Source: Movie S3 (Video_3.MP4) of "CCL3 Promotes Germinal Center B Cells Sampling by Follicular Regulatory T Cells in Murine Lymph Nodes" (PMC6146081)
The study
The authors use two-photon microscopy of mouse lymph nodes to ask whether the chemokine CCL3, made by germinal center (GC) B cells, affects how follicular T cells interact with them.

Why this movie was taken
It illustrates how encounters between follicular regulatory T (Tfr) cells and GC B cells were scored: "strict" (cell-to-cell contact unambiguous in 3D) or "non-strict" (cells within about 1 µm). Inguinal lymph node, 8 days after immunization; the legend does not say whether intravital or explanted. Red: transferred tdTomato Tfr cell. Cyan: CCL3+/+ HyHEL10 B cells (CFP). Green: CCL3-/- HyHEL10 B cells (GFP). The recipient's other cells are mostly unlabelled. Main panel at left: 40 µm slice; the dashed white line separates areas labelled Germinal Center and Follicle. Zoomed, 3D-rotated insets may appear beside it, and playback may pause. Stacks every 25 s; clock in mm:ss, 00:00 to 06:55. No scale bar is visible in the frames seen.

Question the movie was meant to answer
How does the red cell move relative to the dashed line and to the cyan and green cells, and how would any close approach be classified?

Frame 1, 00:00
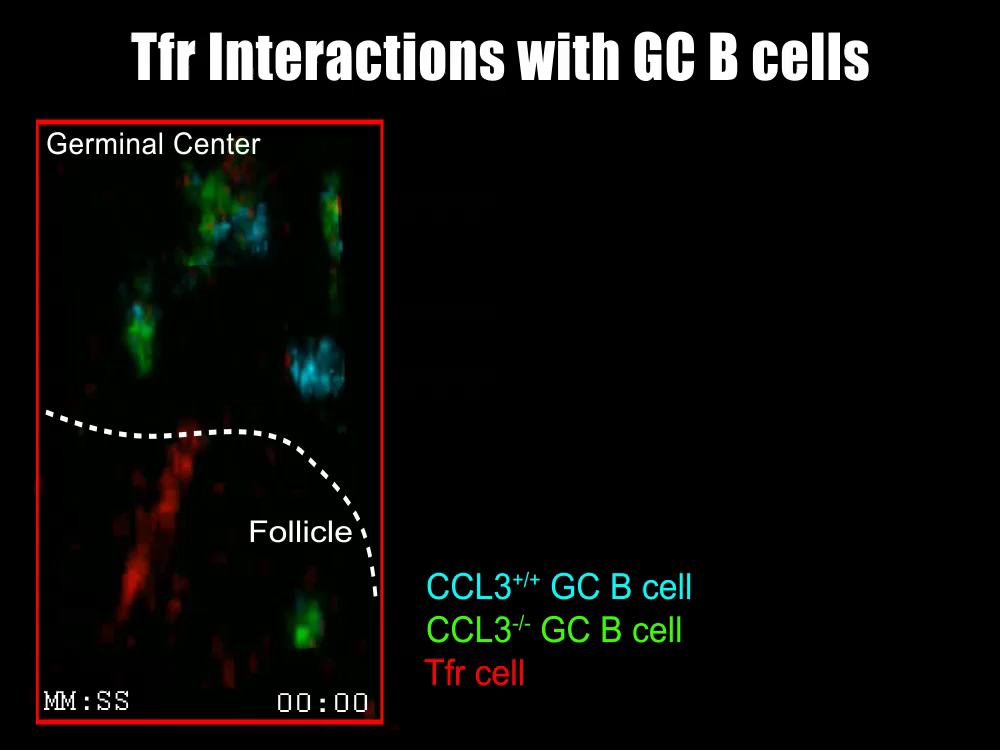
A germinal center is a cluster of proliferating, mutating B cells inside a lymph node follicle. There, Tfh cells help the B cells that present antigen well, while Tfr cells restrain autoreactive responses. How they do so is incompletely understood, but CTLA-4 has been implicated (PMC8222975), and a contact-dependent step of that kind would make it matter how often they meet a given B cell. CXCL13 acting on CXCR5 helps T cells reach the follicle, although mouse Tfr cells lacking CXCR5 still enter germinal centers in reduced numbers (PMC6988108), so other cues must exist. CCL3, which can attract T cells through CCR1 or CCR5, might add a short-range cue from the B cell itself. Placing CCL3-competent and CCL3-deficient HyHEL10 B cells in one node lets a Tfr cell meet both in the same environment, though one encounter cannot establish a preference.

At the start, the Tfr cell lies in the follicle, drawn out along an axis that points into the germinal center, with one end at the border. That shape suits a crawling T cell, but a single frame cannot show its direction. Both B cell genotypes lie in the germinal center, some intermingled, and one CCL3-deficient cell sits on the follicle side. Dark tissue separates the Tfr cell from every labelled B cell, so no encounter is scorable yet; the apparently empty space is packed with unlabelled cells it may be touching unseen.

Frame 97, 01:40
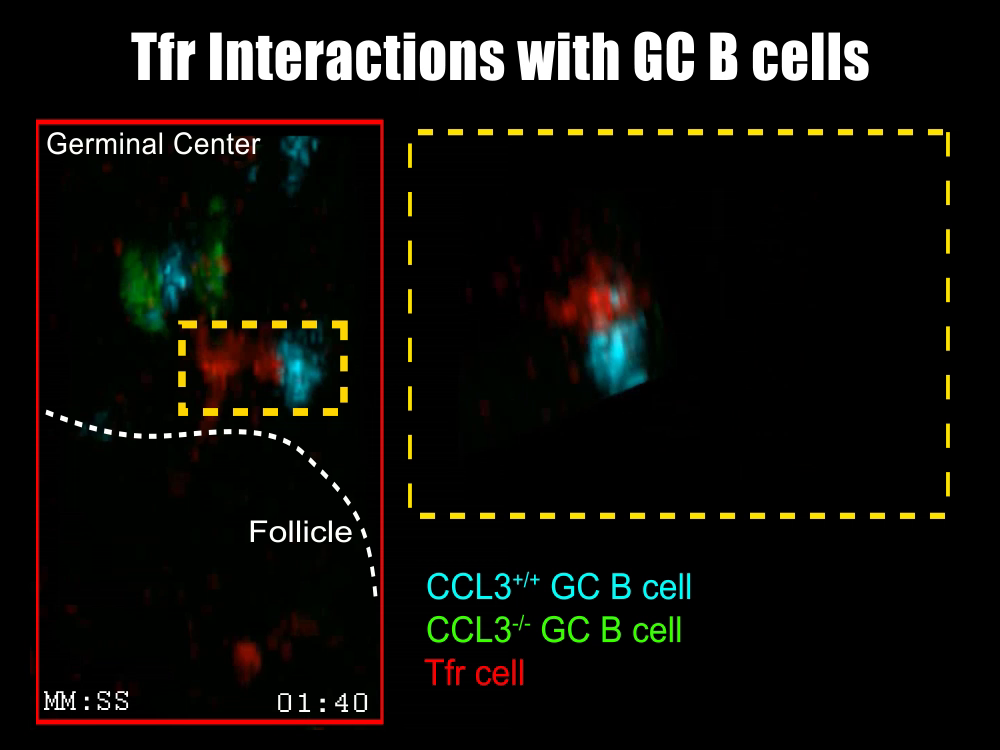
The Tfr cell has crawled out of the follicle into the germinal center and met a CCL3-competent B cell. It moved fastest at the start: by 00:25 the long follicular body had gathered into a compact mass straddling the border, with only a thin tail left behind. It then stayed astride the border at 00:50 and 01:15, its bulk edging inward. By 01:40 its body lies inside, with a process reaching sideways to the B cell and another trailing back toward the follicle. The end at the border was therefore the leading one. The B cell shifted little, so the Tfr cell did most of the approaching, probably by actin-driven protrusion and contraction of its rear.

Playback holds at 01:40 while the pair is rotated; the process and B cell stay joined with no dark gap from several angles, which fits a strict contact, although optical resolution cannot prove membranes touch. Such contact could allow suppression, for instance through CTLA-4 as in other studies, but nothing here reports signalling.

The sideways reach could reflect CCL3 attraction, but random crawling or steering around unlabelled cells would look the same. A third, shorter limb points toward the CCL3-deficient cells, which lie nearby without comparably clear contact.

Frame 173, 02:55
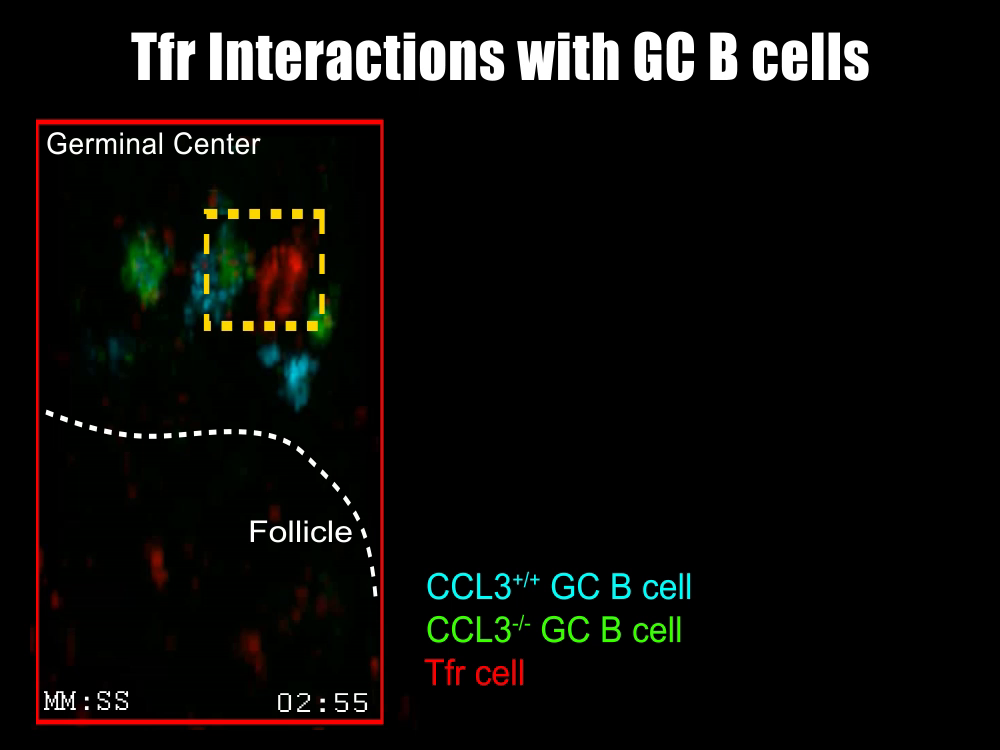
The Tfr cell has ended its first encounter and crawled deeper into the germinal center. The authors score that encounter as a strict contact with the CCL3-competent B cell. The Tfr body drew up against the B cell by 02:05, then at 02:30 stretched away from the border with its rear still beside it. By 02:55 dark tissue separates the two. The B cell stayed near the border, so the Tfr cell did the leaving, probably by advancing its front and then retracting its rear. The pair was apart at 01:15 and again at 02:55, so contact lasted less than 100 seconds; it lasted at least 25 seconds, or 50 if the rear still touched at 02:30. CCL3 competence did not hold the Tfr cell here, and nothing shows whether the contact delivered a suppressive signal.

The Tfr cell, now more compact, lies near a boxed CCL3-deficient B cell across a narrow dark gap. That suggests a non-strict encounter, but a single projection cannot settle it. Another CCL3-deficient cell first appeared at 02:30 beside the Tfr cell's rear and is now brighter on its opposite side, perhaps having moved in from another depth.

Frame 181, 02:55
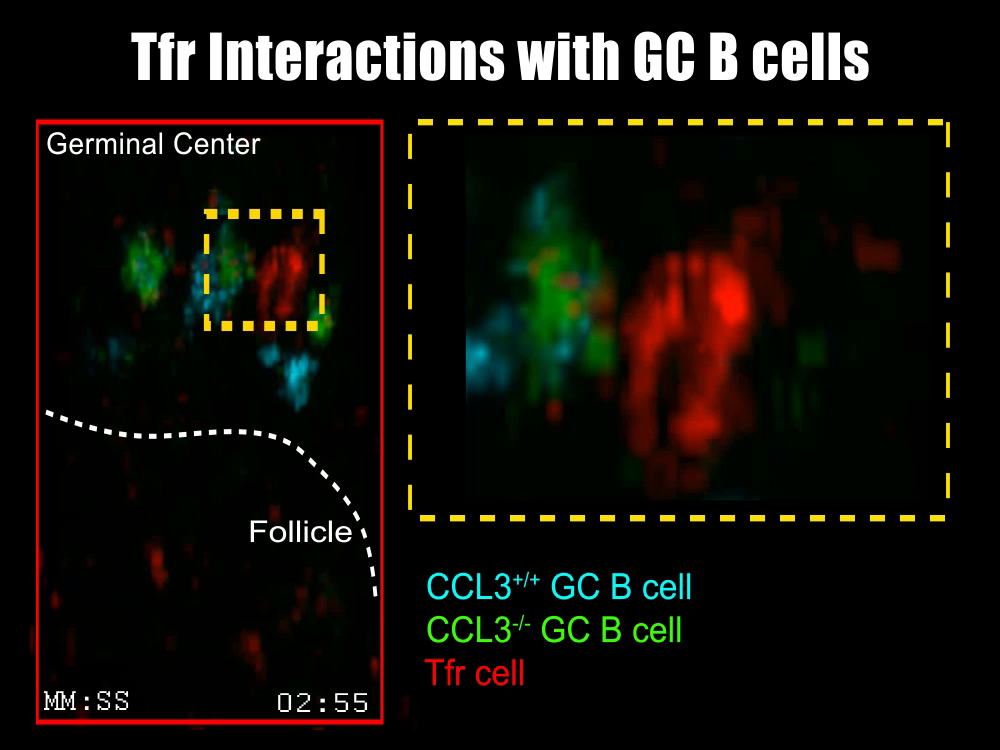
No biological time passes here, because the clock holds at 02:55 while the pair is enlarged. The Tfr cell and the CCL3-deficient B cell are close neighbours without resolved contact: a thin dark gap runs between their facing edges, and no process bridges it, unlike at the first encounter. This fits a non-strict encounter, though other angles are needed to exclude contact at another depth, and without a scale bar the roughly 1 µm limit cannot be checked.

The distinction matters because CTLA-4-type suppression needs membranes to touch, whereas secreted signals could cross such a gap. A fine protrusion too dim to detect could still bridge it. CCL3-competent cells crowd this B cell, so even a chemokine cue here could not be assigned to one genotype. Tomato-channel specks over the B cell resemble the scattered background and are not good evidence of membrane transfer. The approach may simply be chance passage through packed tissue.

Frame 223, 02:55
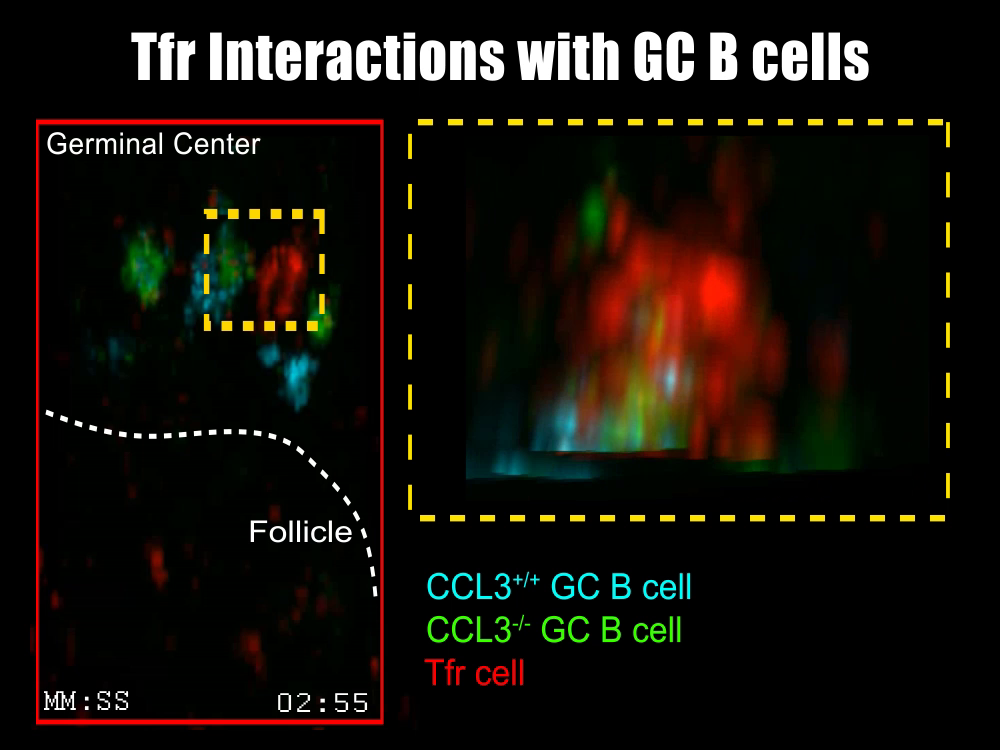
The Tfr cell and the CCL3-deficient B cell remain neighbours rather than resolved contact partners, and the clock still reads 02:55, so neither has moved. As the pair is turned, a thin dark gap persists between their main bodies from several angles, which strengthens the non-strict reading. In the final view their signals overlap, but this is best explained by one cell lying in front of the other along the line of sight; it is not new contact. Poorer depth resolution also smears the cells in side view, so a fine bridging process remains possible.

Rotation also pulls a small GFP-positive piece with adjoining Tomato signal away from the B cell body, placing it at another depth. It could be a fragment or part of another cell. Some Tomato specks still overlie the B cell, but shared signal at this resolution does not establish membrane transfer.

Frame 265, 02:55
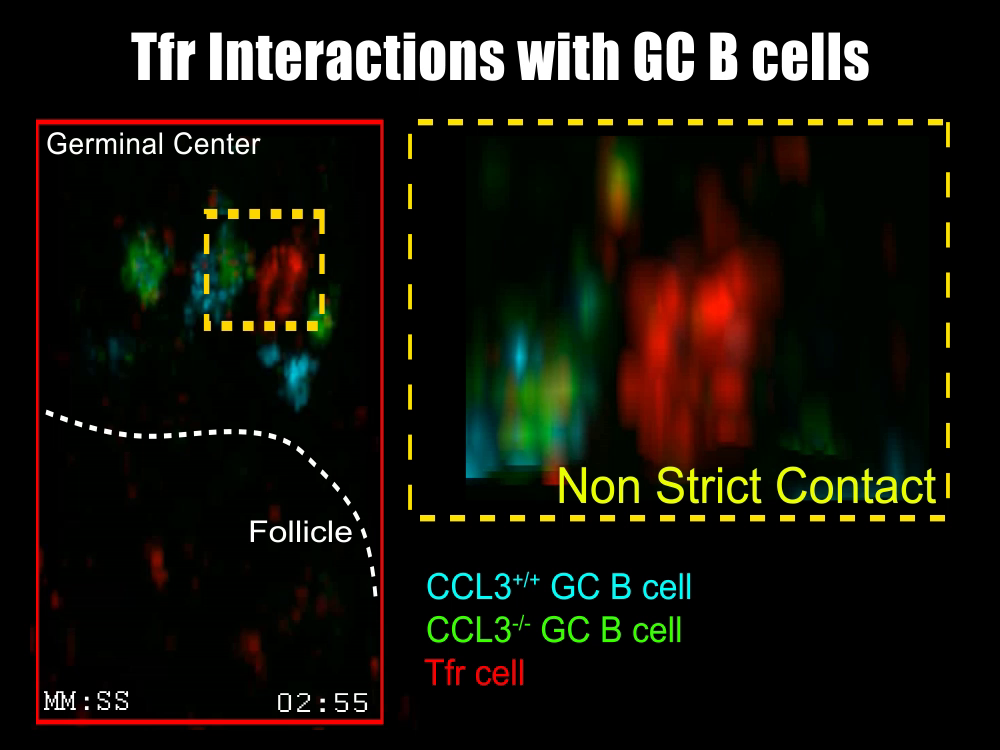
The Tfr cell and the CCL3-deficient B cell are close neighbours without resolved contact, and the authors now score the pair as "Non Strict Contact". The clock still holds at 02:55, so neither cell has moved. Their signals merge in some orientations, but a dark gap separates the bodies in others. One clear view between them outweighs the overlaps, which arise when one cell lies in front of the other. A very thin or dim process could still escape detection.

The small GFP-positive piece and its Tomato neighbour also sit side by side at some angles and merge at others, so they are probably separate objects rather than one double-labelled fragment.

So far this Tfr cell has made one strict contact with a CCL3-competent B cell and one non-strict approach to a CCL3-deficient cell. That pattern would fit CCL3 favouring contact, but two encounters chosen to illustrate scoring cannot distinguish this from chance, and suppression is not reported here.

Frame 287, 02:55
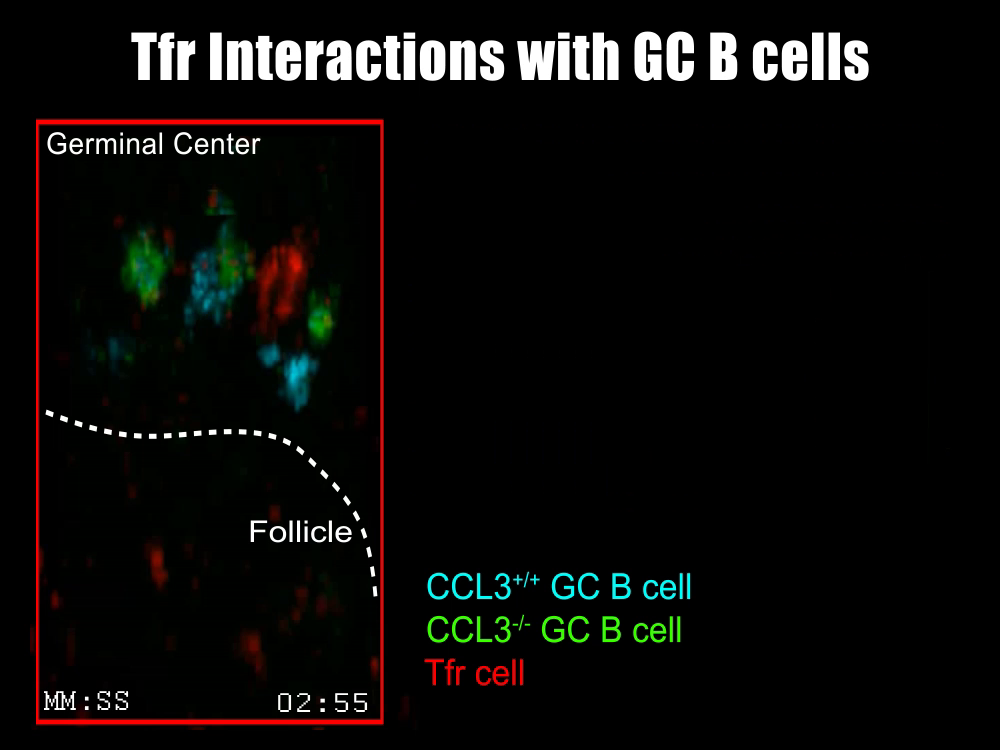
The Tfr cell has not moved, because the clock still holds at 02:55; only the enlarged view and its box have gone, uncovering the pair's surroundings. The Tfr cell sits inside the germinal center among several labelled B cells. The scored CCL3-deficient cell lies on one side, overlapping a CCL3-competent neighbour. A second CCL3-deficient cell lies close on the opposite side, and the CCL3-competent cells near the border lie behind.

With the box gone, the Tfr cell looks somewhat elongated, tapering back toward the border, so my earlier "more compact" was only relative to its stretched shape at 02:30. The taper could be a rear still retracting as the cell crawls inward, though a still image cannot show that.

The second CCL3-deficient cell looks about as near as the scored one, but it was not rotated here, so its distance in depth is unknown. In such crowding, near approaches to either genotype are likely by chance.

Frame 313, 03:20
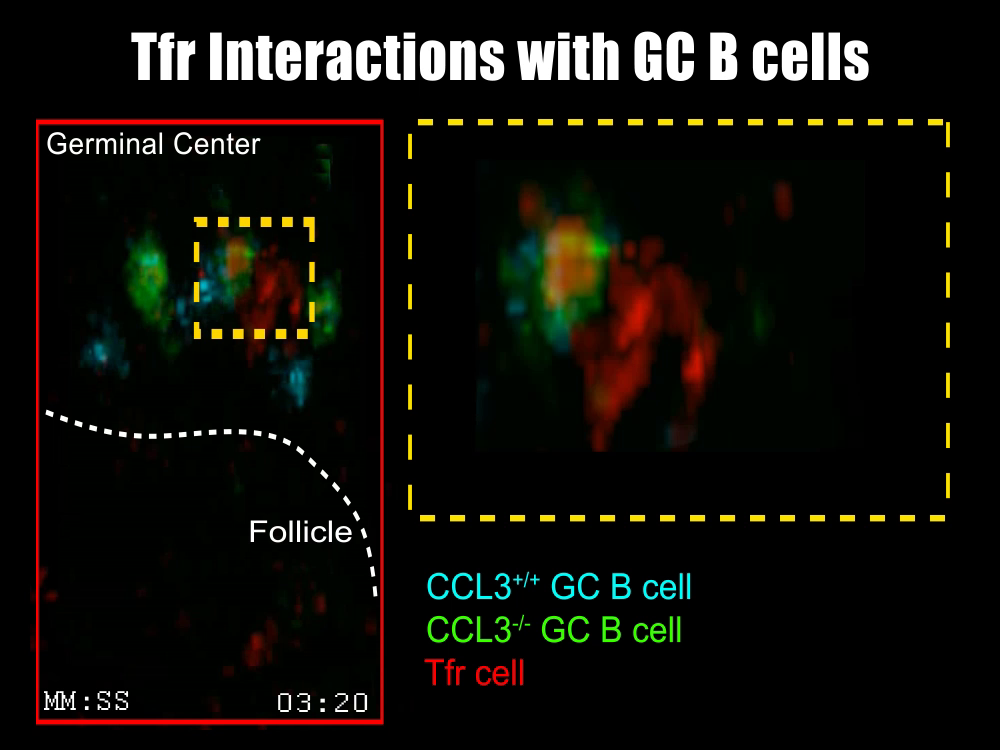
The Tfr cell has stopped advancing into the germinal center and begun to draw back toward the border, while closing on what appears to be the same CCL3-deficient B cell it approached at 02:55. In 25 seconds its bulk has slid mainly toward the border and partly sideways, and it has spread into a forked shape with two limbs pointing that way. The B cell moved little, so the Tfr cell mostly closed the gap. The limbs may be new protrusions in the direction of travel, which weakens my guess that its taper was a rear retracting during inward crawling.

The enlarged view shows the two cells abutting with little or no dark gap, making this a candidate strict contact until other angles are shown. A broad Tomato patch now covers the B cell, where there were only specks. It could be a Tfr process above or below it, or unrelated Tomato material; membrane transfer is not established.

If contact is confirmed, a B cell lacking CCL3 can still be engaged, perhaps through CXCL13-guided or random crawling, or through CCL3 from its competent neighbours.

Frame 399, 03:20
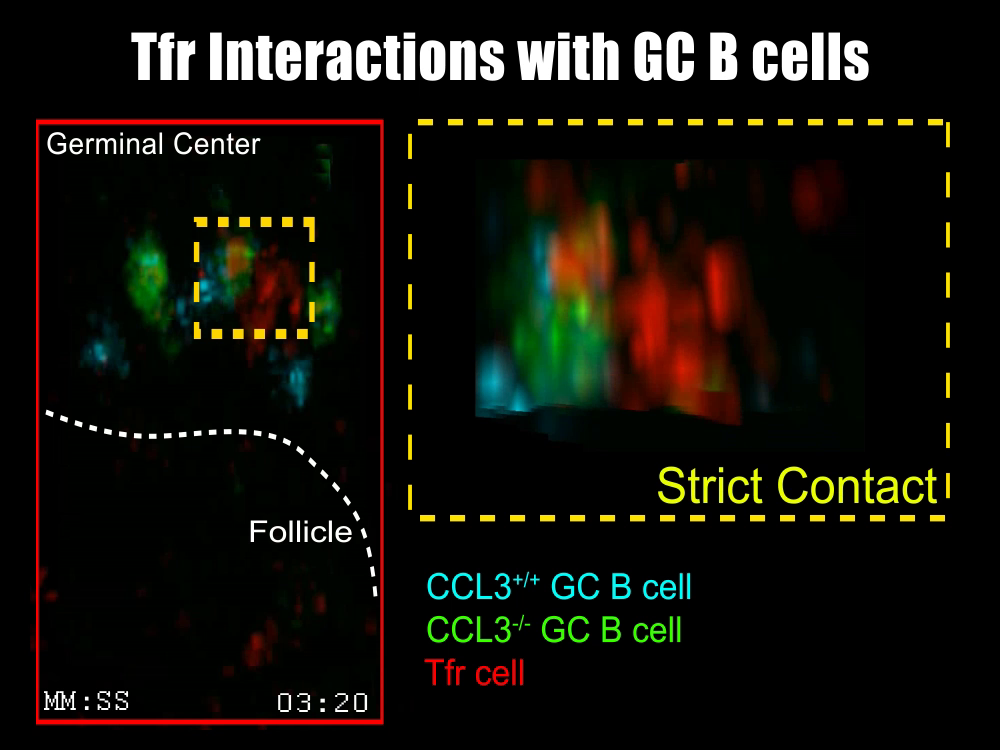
The Tfr cell is now scored by the authors as making a "Strict Contact", evidently with the CCL3-deficient B cell beside it, so the near miss at 02:55 became a contact within 25 seconds. The clock holds at 03:20, so neither cell moves. As the pair turns, their flanks abut in several side views. The end-on overlaps add little, and a thin dim seam in the final view means membrane apposition is still inferred.

The side views also place much of the broad Tomato patch toward one end of the B cell in depth, with GFP-rich cell beyond it. That favours a Tfr process or separate Tomato material lying over the B cell rather than Tomato spread through it, though depth blur prevents a firm choice.

The earlier pattern of strict contact only with a CCL3-competent cell no longer holds: this Tfr cell has engaged both genotypes. The B cell's own CCL3 is therefore not required for contact, but CCL3-competent neighbours could still supply some, and contact frequency could still differ.

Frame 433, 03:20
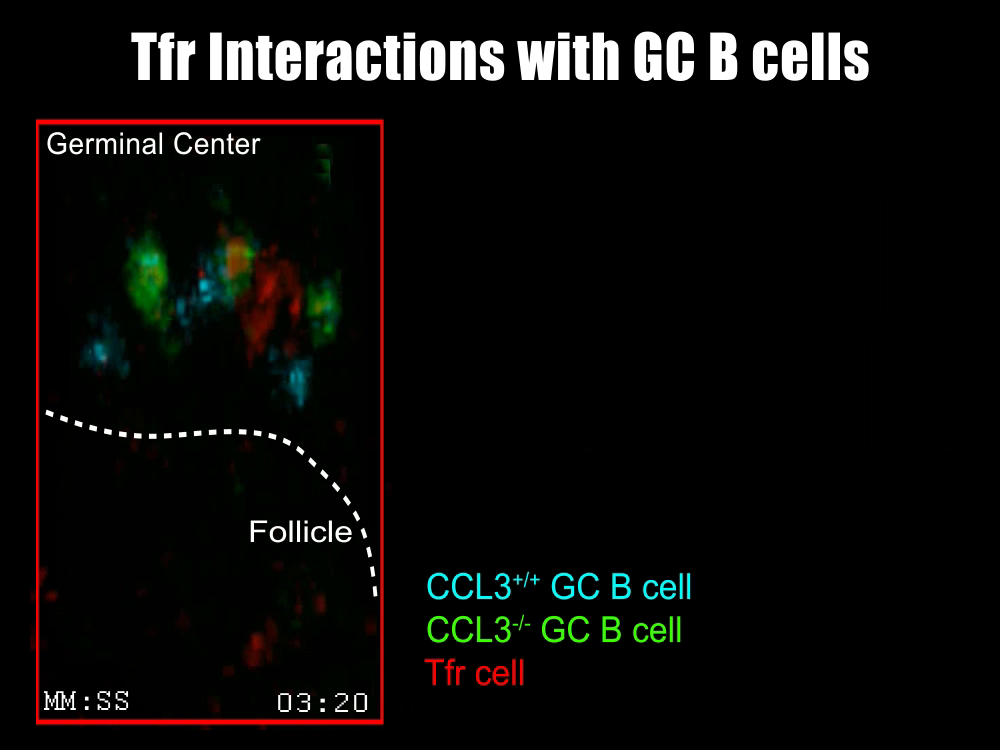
The Tfr cell has not moved: the clock still holds at 03:20, and only the enlarged view and its box have gone. No contact time can be added, so how long this strict contact lasts depends on the next time points.

The uncovered surroundings show the Tfr cell wedged between two CCL3-deficient B cells. The scored one lies against its inner flank, and the other sits across a narrow dark gap on the opposite side, where separation in depth is unknown. The nearest CCL3-competent cells adjoin the scored B cell's far side or lie back toward the border, close enough that any CCL3 they secrete could plausibly reach this site.

The Tomato patch is compact and partly rimmed by GFP, with no obvious broad bridge to the Tfr body in this projection. That slightly favours separate Tomato material over a Tfr process, though a thin link at another depth could be missed.

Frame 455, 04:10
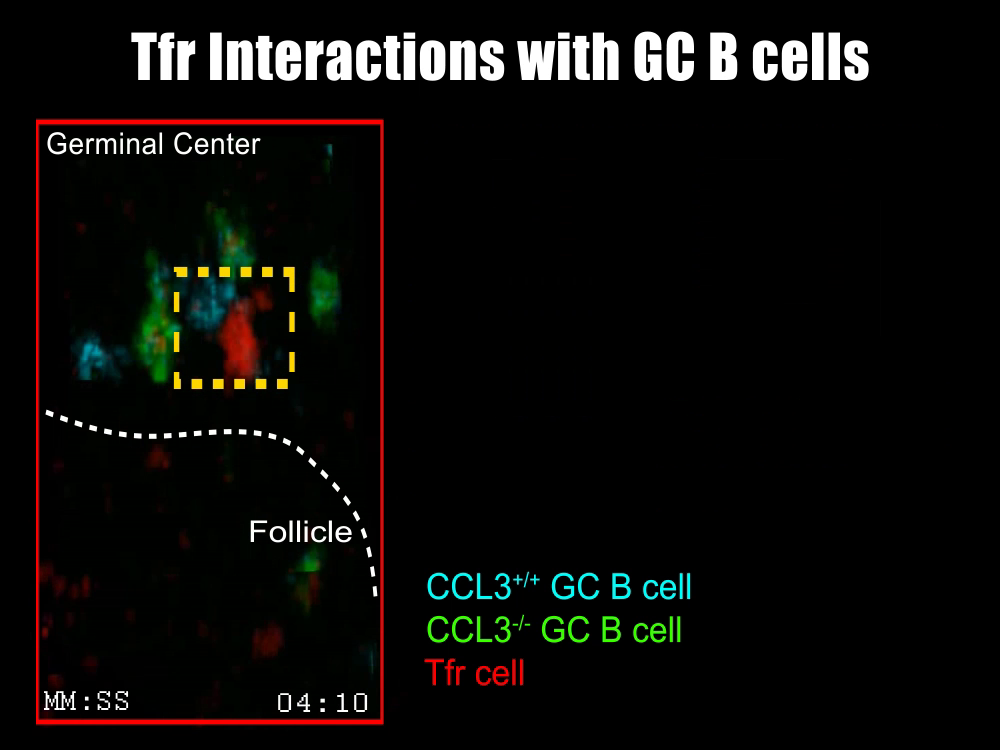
The Tfr cell has let go of the CCL3-deficient B cell, drawn back further toward the border while staying inside the germinal center, and come up against a CCL3-competent B cell. By 03:45 its bulk had already parted from the CCL3-deficient cell, with a thin process and an arc of small Tomato pieces still reaching toward it. By 04:10 a dark gap separates those two, and the Tfr cell is compact except for a small knob, probably a retracting tail. The two were not in contact at 02:55 either, so the strict contact lasted under about 75 seconds and may have ended sooner.

The CCL3-competent B cell stayed near its earlier position, so the Tfr cell did most of the approaching. Their edges abut in the boxed area, a candidate strict contact until rotated. The turn could reflect CCL3 attraction, but it began before contact with this cell, and ordinary crawling among crowded cells would also produce it.

The broad Tomato patch had already gone from the CCL3-deficient cell by 03:45, which argues against stable membrane transfer. The arc of pieces left at that moment favours a Tfr process being withdrawn, though separate material passing by remains possible.

